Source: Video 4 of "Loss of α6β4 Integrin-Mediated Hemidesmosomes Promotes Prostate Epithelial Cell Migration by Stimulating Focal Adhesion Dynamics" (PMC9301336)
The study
The authors use human prostate epithelial lines, benign RWPE1 and malignant PC3 (from a bone metastasis), each either parental or with α6- or β4-integrin knocked out by CRISPR to disrupt hemidesmosomes, and study cell migration and focal adhesions.

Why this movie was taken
It is one of six videos (S1–S6) of sparsely seeded cells used for single-cell tracking. The file has no descriptive caption or label. If the videos follow the paper's usual order (RWPE1, α6-KO, β4-KO, then the same for PC3), this one is parental PC3; the exact line and genotype are unsure. Cells were plated on fibronectin and allowed to settle for 15 h. Single panel, phase contrast, 10x objective, no fluorescent marker; grey levels are optical contrast only. One image every 2 min for 3 h (91 frames). No clock or scale bar visible.

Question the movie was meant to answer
How do individual cells in a sparse culture move and change shape over 3 h, in speed, direction and edge activity?

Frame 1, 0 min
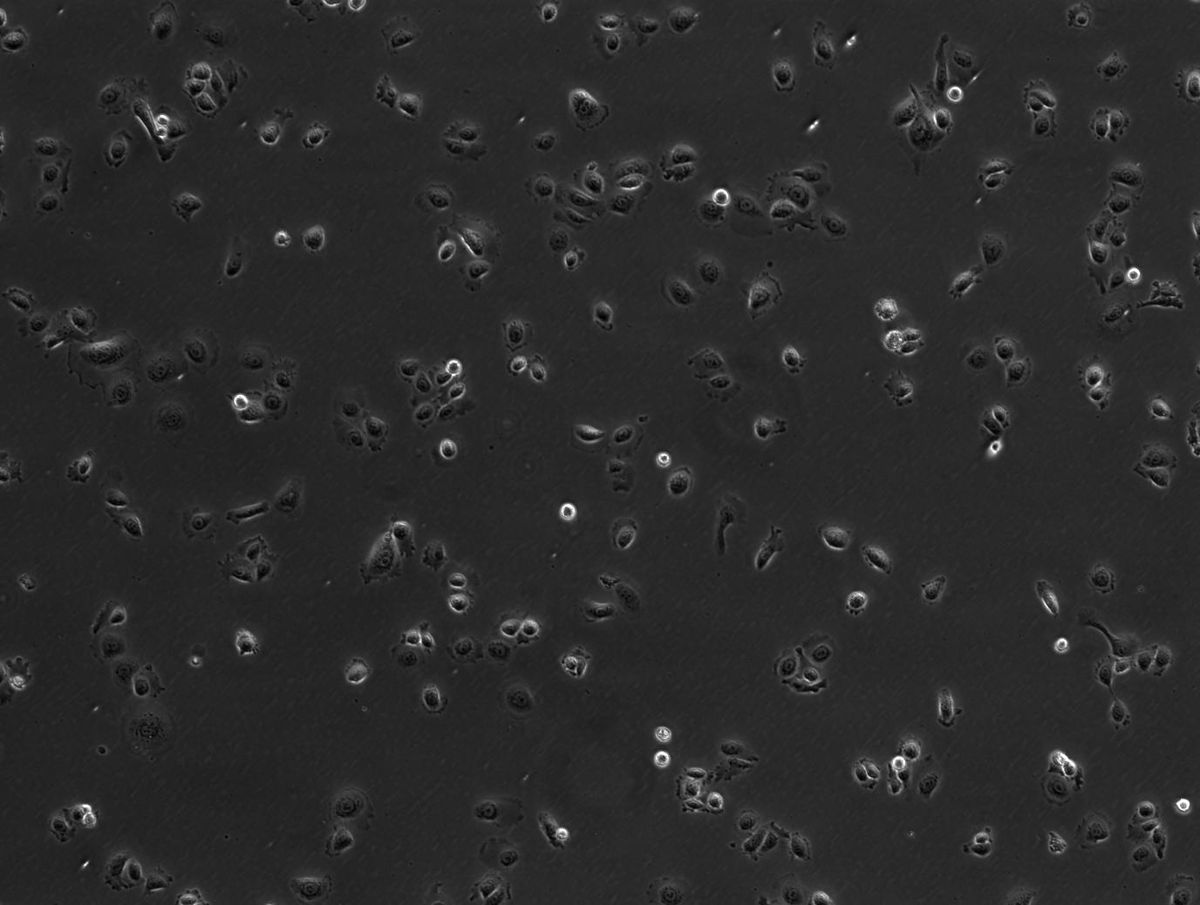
These are human prostate epithelial cells, possibly parental PC3, crawling on fibronectin, which they grip mainly through integrins such as α5β1. In cells of this kind, Rac- and Arp2/3-driven actin polymerisation pushes out a thin lamellipodium, new adhesions under it mature into focal adhesions linked to actin, and myosin II contraction pulls the body forward and peels off the rear. Integrin α6β4 instead binds laminin and anchors keratin filaments in hemidesmosomes, so removing it could alter how firmly cells hold on and how force reaches focal adhesions. Sparse seeding lets each cell choose its own direction, and the movie will test how fast and how persistently it does so.

After 15 h most cells have attached and spread, with a thick nuclear region ringed by a thin, scalloped margin that suggests ruffling. Many sit alone, others in loose groups of two to eight, which could reflect division or chance contact. Some are already polarised, with a broad frayed front and narrow tail, while others are spread all round with no obvious front. A minority are round and strongly refractile, hence tall and weakly spread; they could be mitotic, poorly attached or dying. One still frame cannot separate these, nor show who is moving.

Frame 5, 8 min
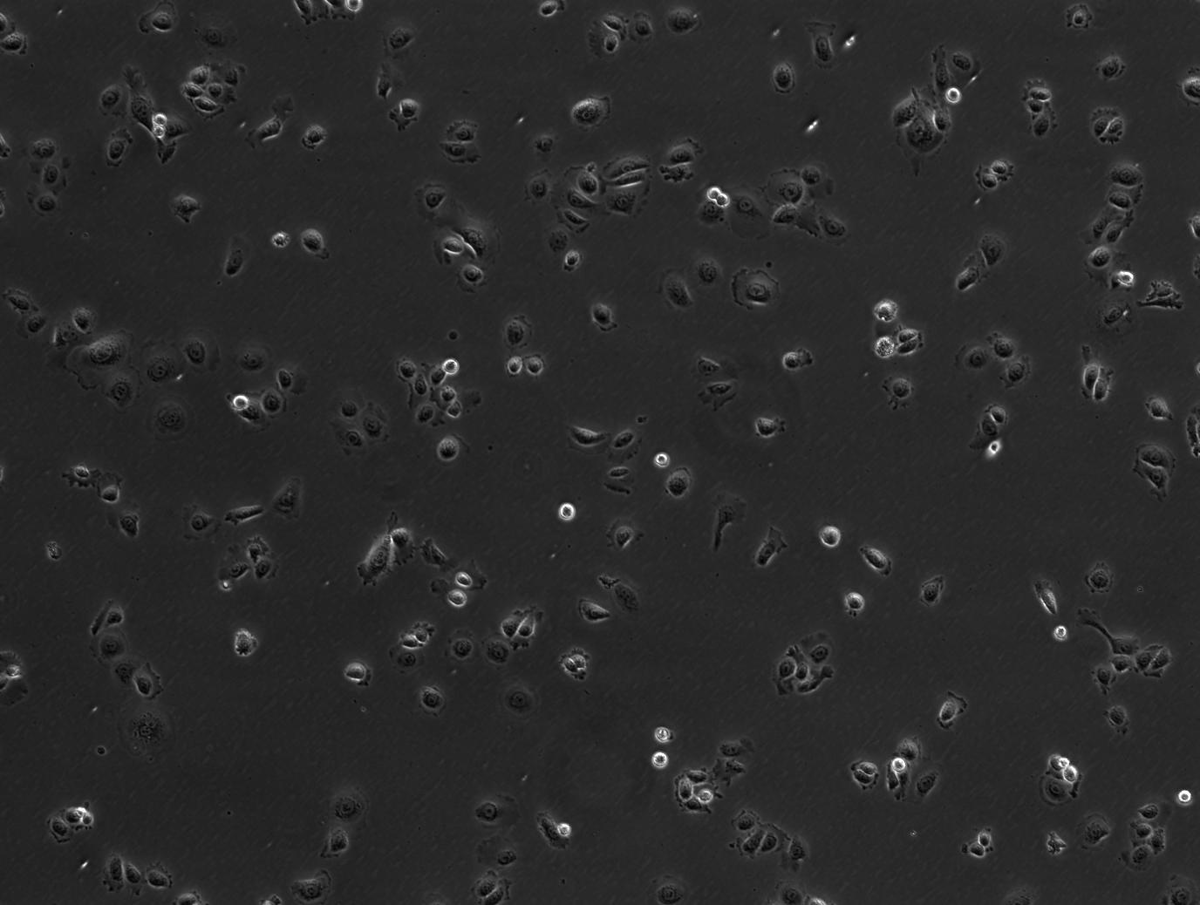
The round cells are now sorting themselves out, and at least one was mitotic. The round, refractile cell beside the upper-central cluster first elongates, then pinches into two small bright bodies by 8 min, as expected of anaphase followed by actomyosin-ring furrowing. A cell in the lower right-centre does the reverse, drawing in from an oval to a bright sphere, probably entering mitosis, when cells typically dismantle many focal adhesions and stiffen their cortex. A bright, rounded pair left of centre flattens and puts out scalloped margins, perhaps daughters respreading. Other round cells barely change, so their state remains open.

Spread cells mostly reshape their edges while their bodies move less than one cell length. One upper-centre cell goes from a lopsided, frayed margin to a broad skirt nearly all round, while an upper-left cell stretches out. Protrusion therefore turns over within minutes, probably through Arp2/3-driven actin assembly and adhesion turnover, but eight minutes is too short to judge persistence.

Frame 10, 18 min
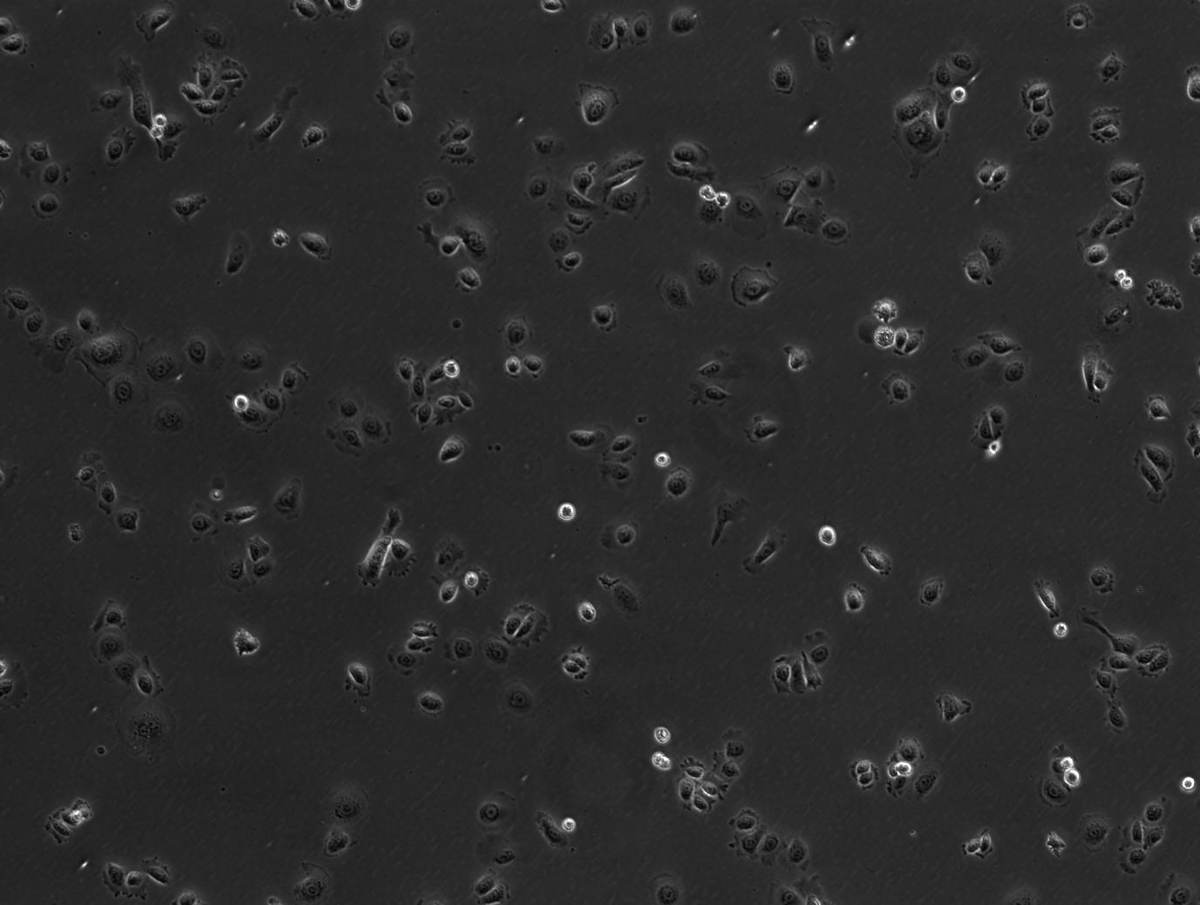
The dividing cell beside the upper-central cluster is now completing cytokinesis. Its two bright daughters draw apart over these 10 min but still appear joined by a thin link, probably the midbody bridge that ESCRT-III cuts later. Neither has clearly respread. Near the right edge, an elongated bright cell becomes a tight pair, probably another division.

Roundness alone does not identify mitosis. Several refractile spheres in the centre stay round without furrowing, so arrest, weak attachment or death remain possible. In contrast, a rounded cell below right of centre lengthens into an oval, and a flat, elongated cell below centre shortens and brightens, perhaps by actomyosin-driven retraction or early mitotic rounding.

Among spread cells, shape again changes more than position. A single cell right of centre stretches into a spindle, as expected when its front advances before its rear lets go. Farther right and lower, an oval cell broadens into a triangular fan, while a jagged cell at the right edge becomes more compact. Most bodies move less than a cell length, with no shared direction.

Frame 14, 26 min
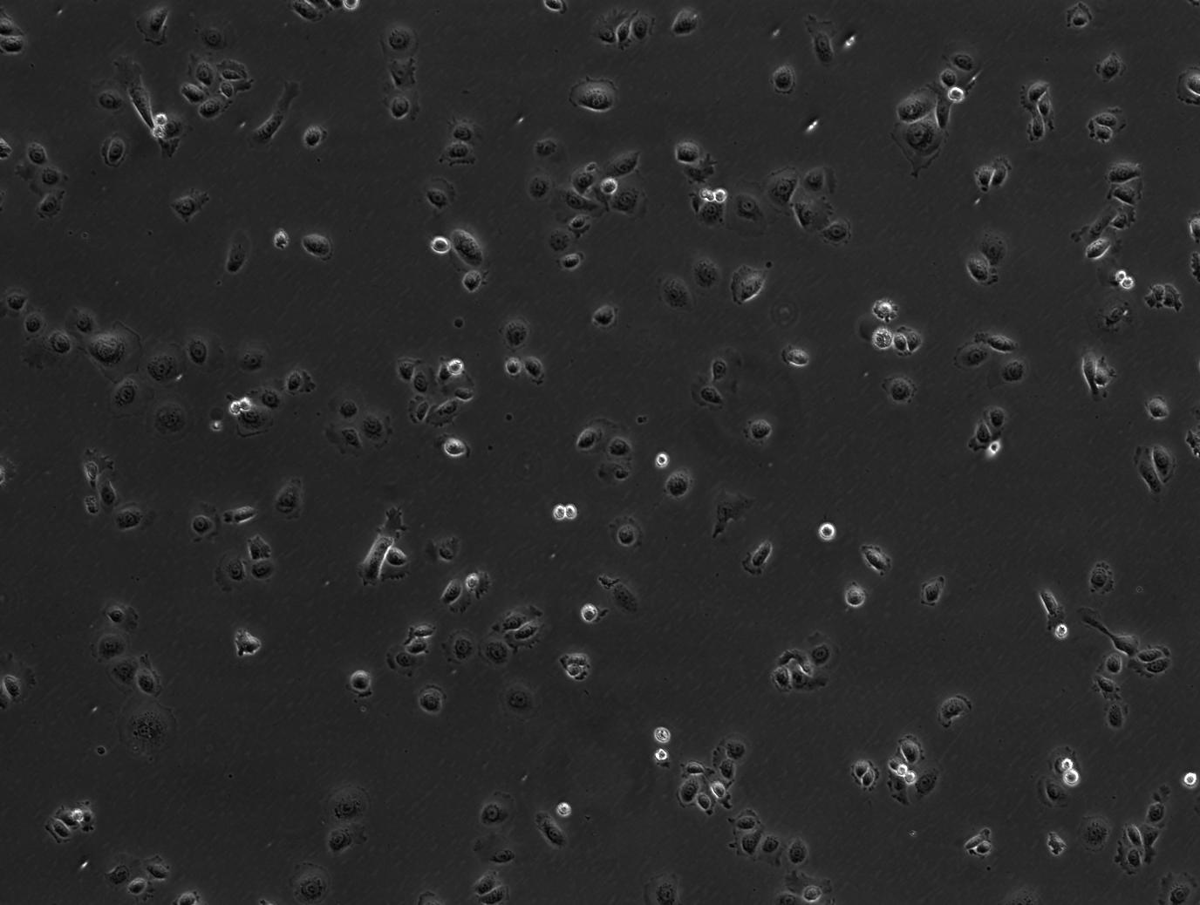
Several cells cleave within these 8 min. One of the central spheres I had listed as possibly arrested, weakly attached or dying was in fact mitotic: it is round at 18 min, lengthens by 22 and is cleft into two equal bright lobes by 24, so anaphase elongation and furrowing take only about 4-6 min, probably driven by the spindle and a RhoA-activated actomyosin ring. A bright cell on a left-hand cluster likewise splits into a pair by 26 min, and a sphere in a lower-right cluster stretches at 18-20 and is a pair by 22-24. The sphere right of centre still does not furrow.

Other cells are rounding up: one beside a large cell in the upper centre-left and one below left of centre become more compact, probably through cortical tension and adhesion loss, though mitotic entry is unproven. The lower member of a bright pair below centre is two-lobed from about 16 to 22 min, then looks like one compact ball at 24-26. Its two lobes suggest division with a tumbling axis, so that one half lies over the other; blebbing is not excluded.

A fan-shaped cell right of centre keeps its broad front while its tail shortens, consistent with rear release, but its body barely advances.

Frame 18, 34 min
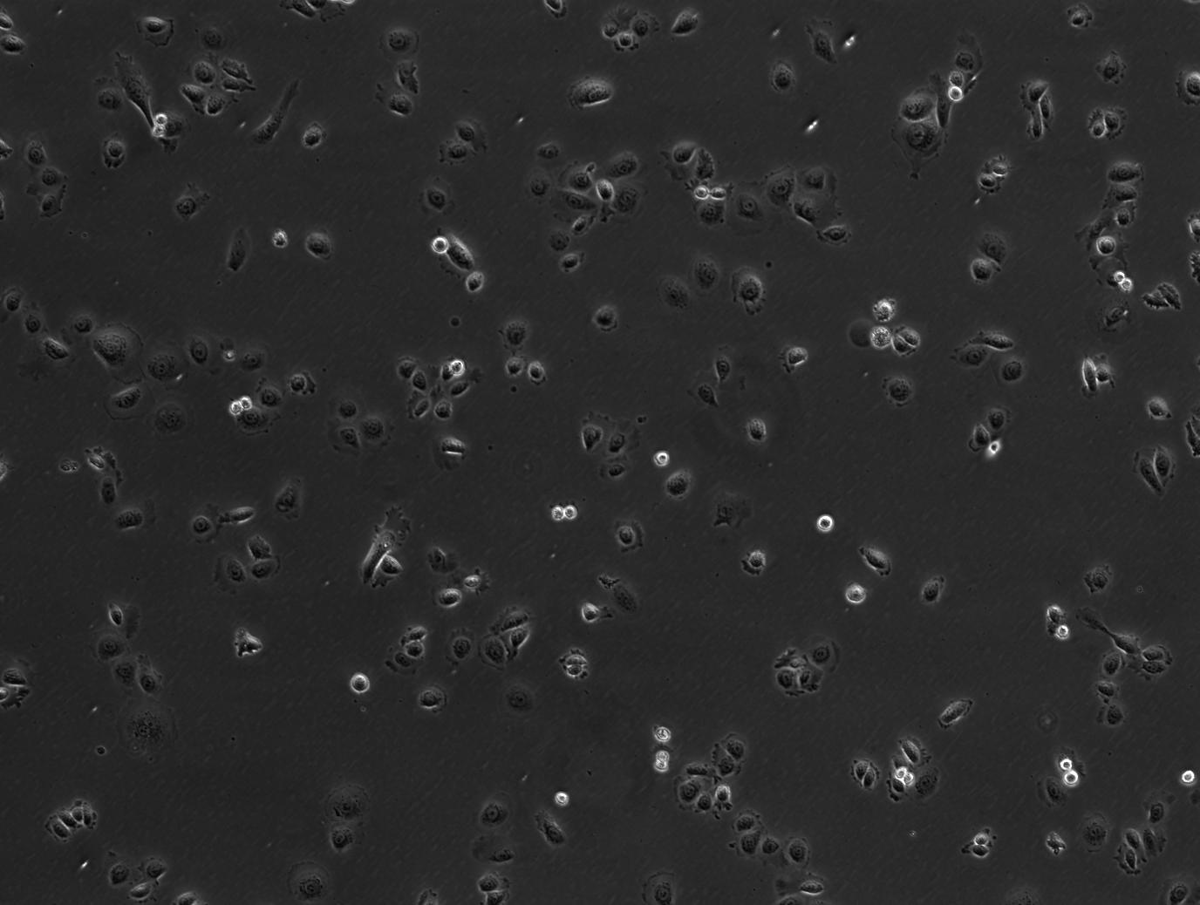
The newly divided and the migrating cells are now behaving differently: division has been quick, but respreading is slow. The central daughters whose furrow formed by 24 min stay bright, round and touching throughout these 8 min, so their adhesions and lamellipodia have probably not yet rebuilt. Beside the upper-central cluster, cleft by 8 min, one daughter begins to lengthen and dim at about 34 min while its sister stays bright, the first sign of flattening. The cell below left of centre keeps rounding and brightening, and still shows no furrow. The refractile sphere right of centre also stays undivided and barely moves.

The lower cell in the bright pair below centre now opens again into two lobes, by 34 min. It neither shrinks further nor breaks up, so it most likely divided and its daughters are swinging back into the plane of the dish.

Right of centre, an elongated cell shortens into a compact body with a scalloped rim by 32-34 min. Its actomyosin probably pulled in the end faster than the front advanced. Nearby, the fan-shaped cell withdraws most of its tail, yet its body hardly advances, so rear retraction alone does not yield sustained migration.

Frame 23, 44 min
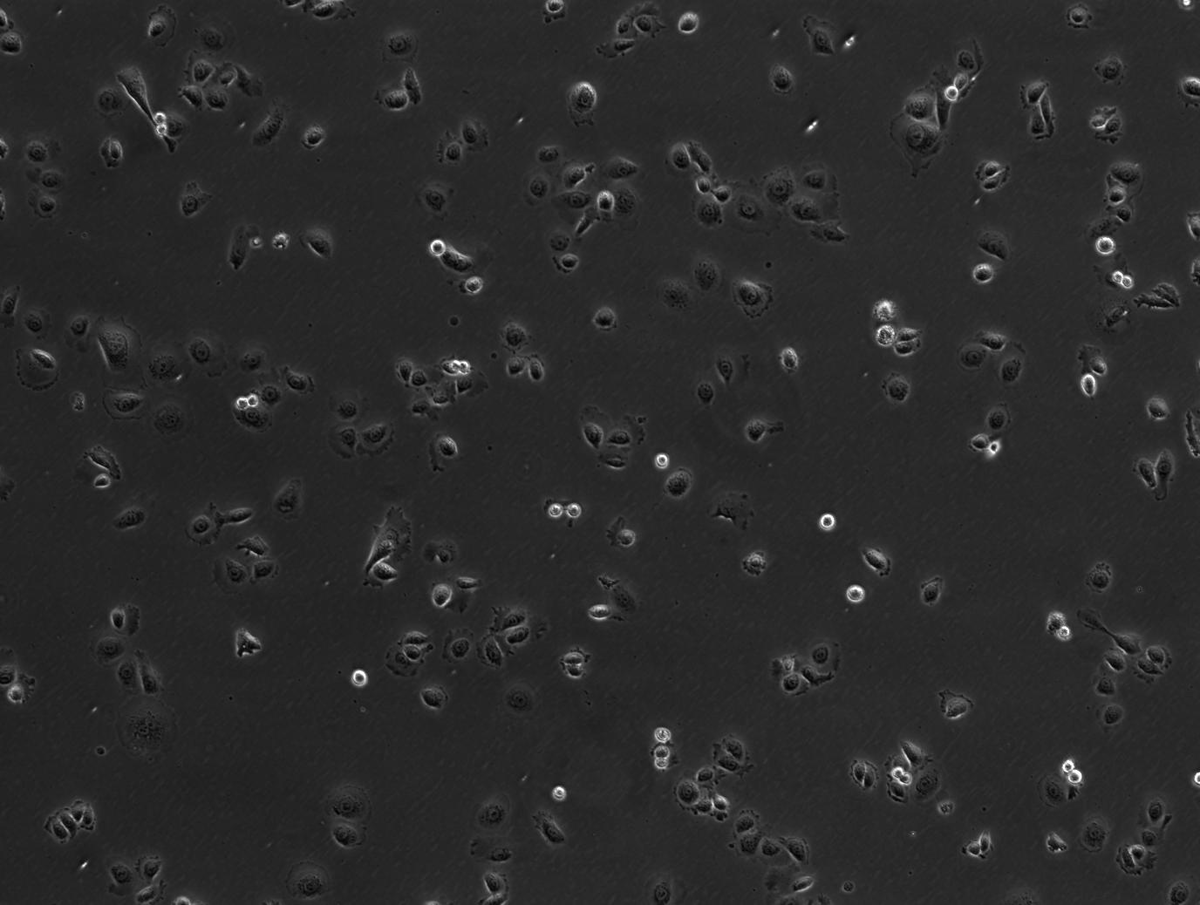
Respreading after division is now under way, on a timescale of tens of minutes. Both daughters beside the upper-central cluster, furrowed by 8 min, have become less refractile by 44 min, so they are probably flattening as integrin adhesions re-form. In the pair that divided below centre, one daughter is also dimming beside the undivided bright sphere. The younger central daughters, furrowed by 24 min, move apart but stay round, perhaps because new protrusions pull in opposite directions. A round cell in the cluster left of centre becomes a two-lobed pair at about 42-44 min, probably another division. The round cells below left and right of centre remain undivided.

Near the left edge, a narrow cell opens a broad, curved lamella within about 6 min, probably Arp2/3-driven, while its body shifts little. The long upper-left spindle shortens to a compact cell, as expected if myosin contraction pulls in a weakly held end.

A small granular body leaves a left-hand group and travels over two body lengths. It could be a motile cell fragment, but a nearby refractile particle moves the same way, so passive drift is more likely.

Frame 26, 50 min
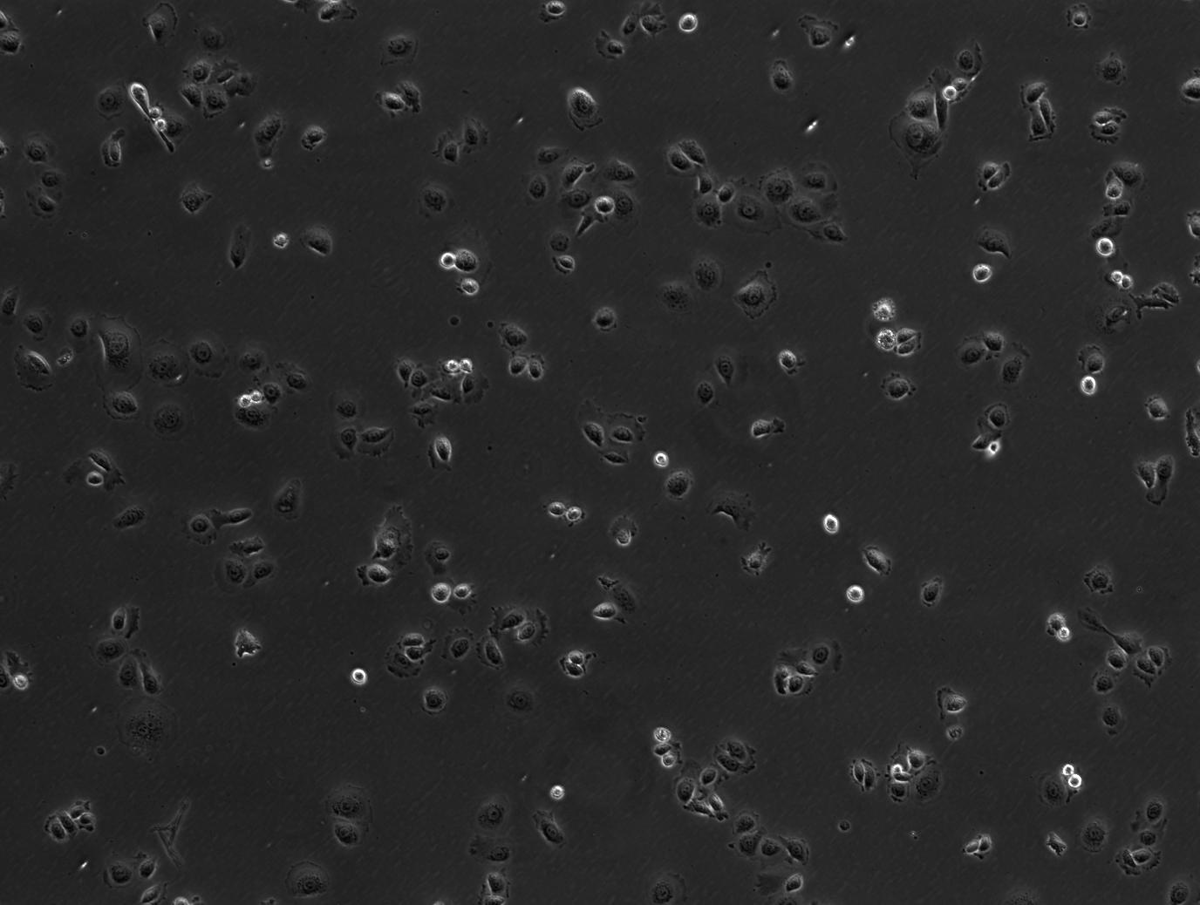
The central daughters, furrowed by 24 min, now begin to respread: they stay round through 34 and 44 min, then lose brightness and lengthen by 50 min, probably as integrin adhesions re-form. The undivided sphere right of centre finally becomes oval at 50 min. This could be anaphase elongation, but no furrow is visible yet. Below left of centre, an oval cell becomes a bright sphere by 48 min, possibly entering mitosis.

Contraction is prominent elsewhere. The upper-left triangular cell narrows into a bright club, and an elongated cell left of centre draws in to a rounder body. The sphere touching it moves with it, so the two are probably attached. Near the left edge, by contrast, another cell spreads a faint, broad lamella within about 4 min.

Several small bodies in separate places travel in roughly the same direction while neighbouring cells stay put, which favours passive drift over motile fragments.

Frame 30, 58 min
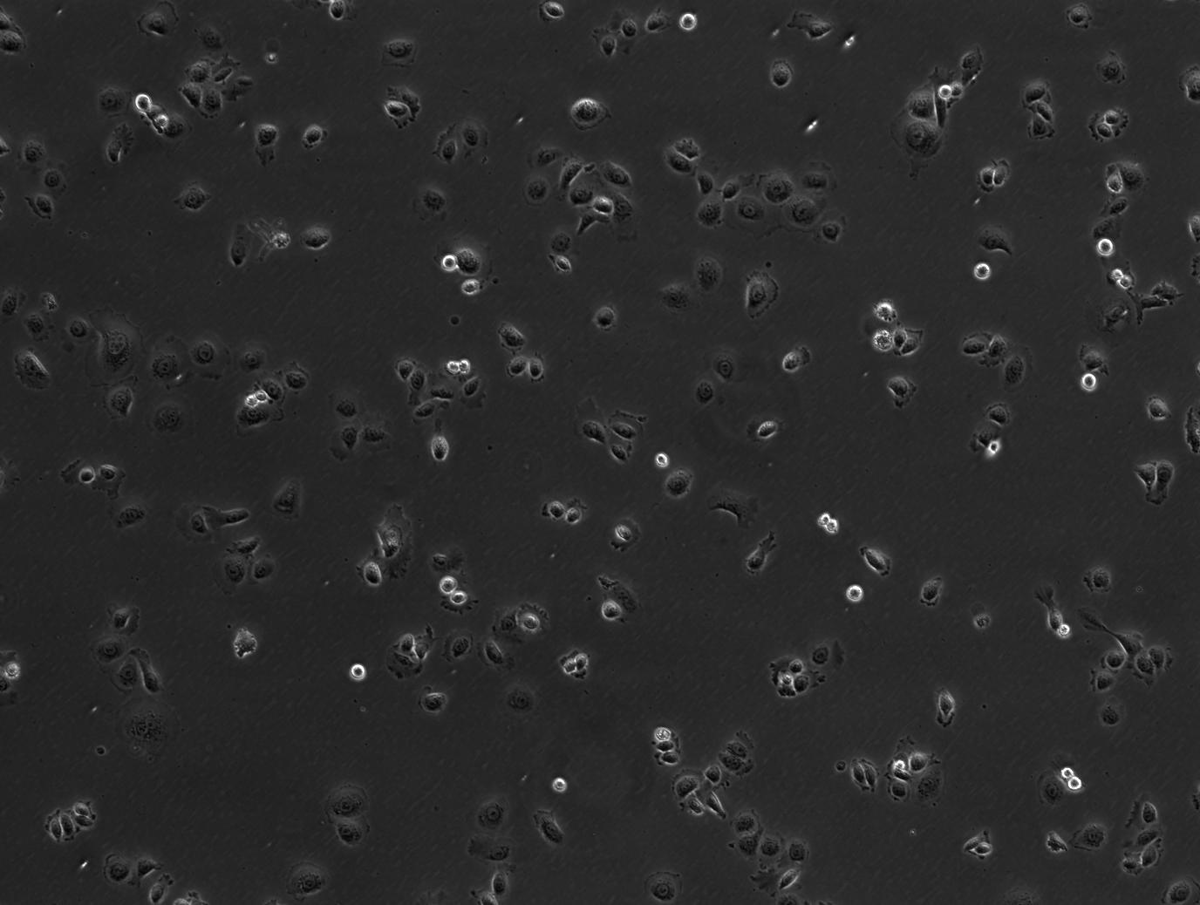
The sphere right of centre has now divided: oval at 50 min, it is a two-lobed pair by about 56-58 min. Its elongation was therefore probably anaphase. It rounded up during the first 10 min, so rounding to cleavage took just under 50 min. That is not unusually slow: in other work a PC3 cell under low light took about 60 min from rounding to cytokinesis (PMC8718804). The spheres just below it and below left of centre rounded up later, from about 36-40 min, and still show no furrow.

The central daughters furrowed by 24 min now have flatter bodies and scalloped skirts, so respreading takes roughly 30 min, consistent with rebuilding adhesions and lamellipodia.

Contraction and extension continue side by side. The upper-left club draws into a sphere, probably through myosin II. Near the left edge, an elongated cell becomes compact while lamella spreads around it and its attached sphere. At the right, one of a bright pair stretches a long process, and a spiky cell right of centre becomes a spindle.

A translucent branched body crosses cells far faster than any crawl, strengthening the case for drift.

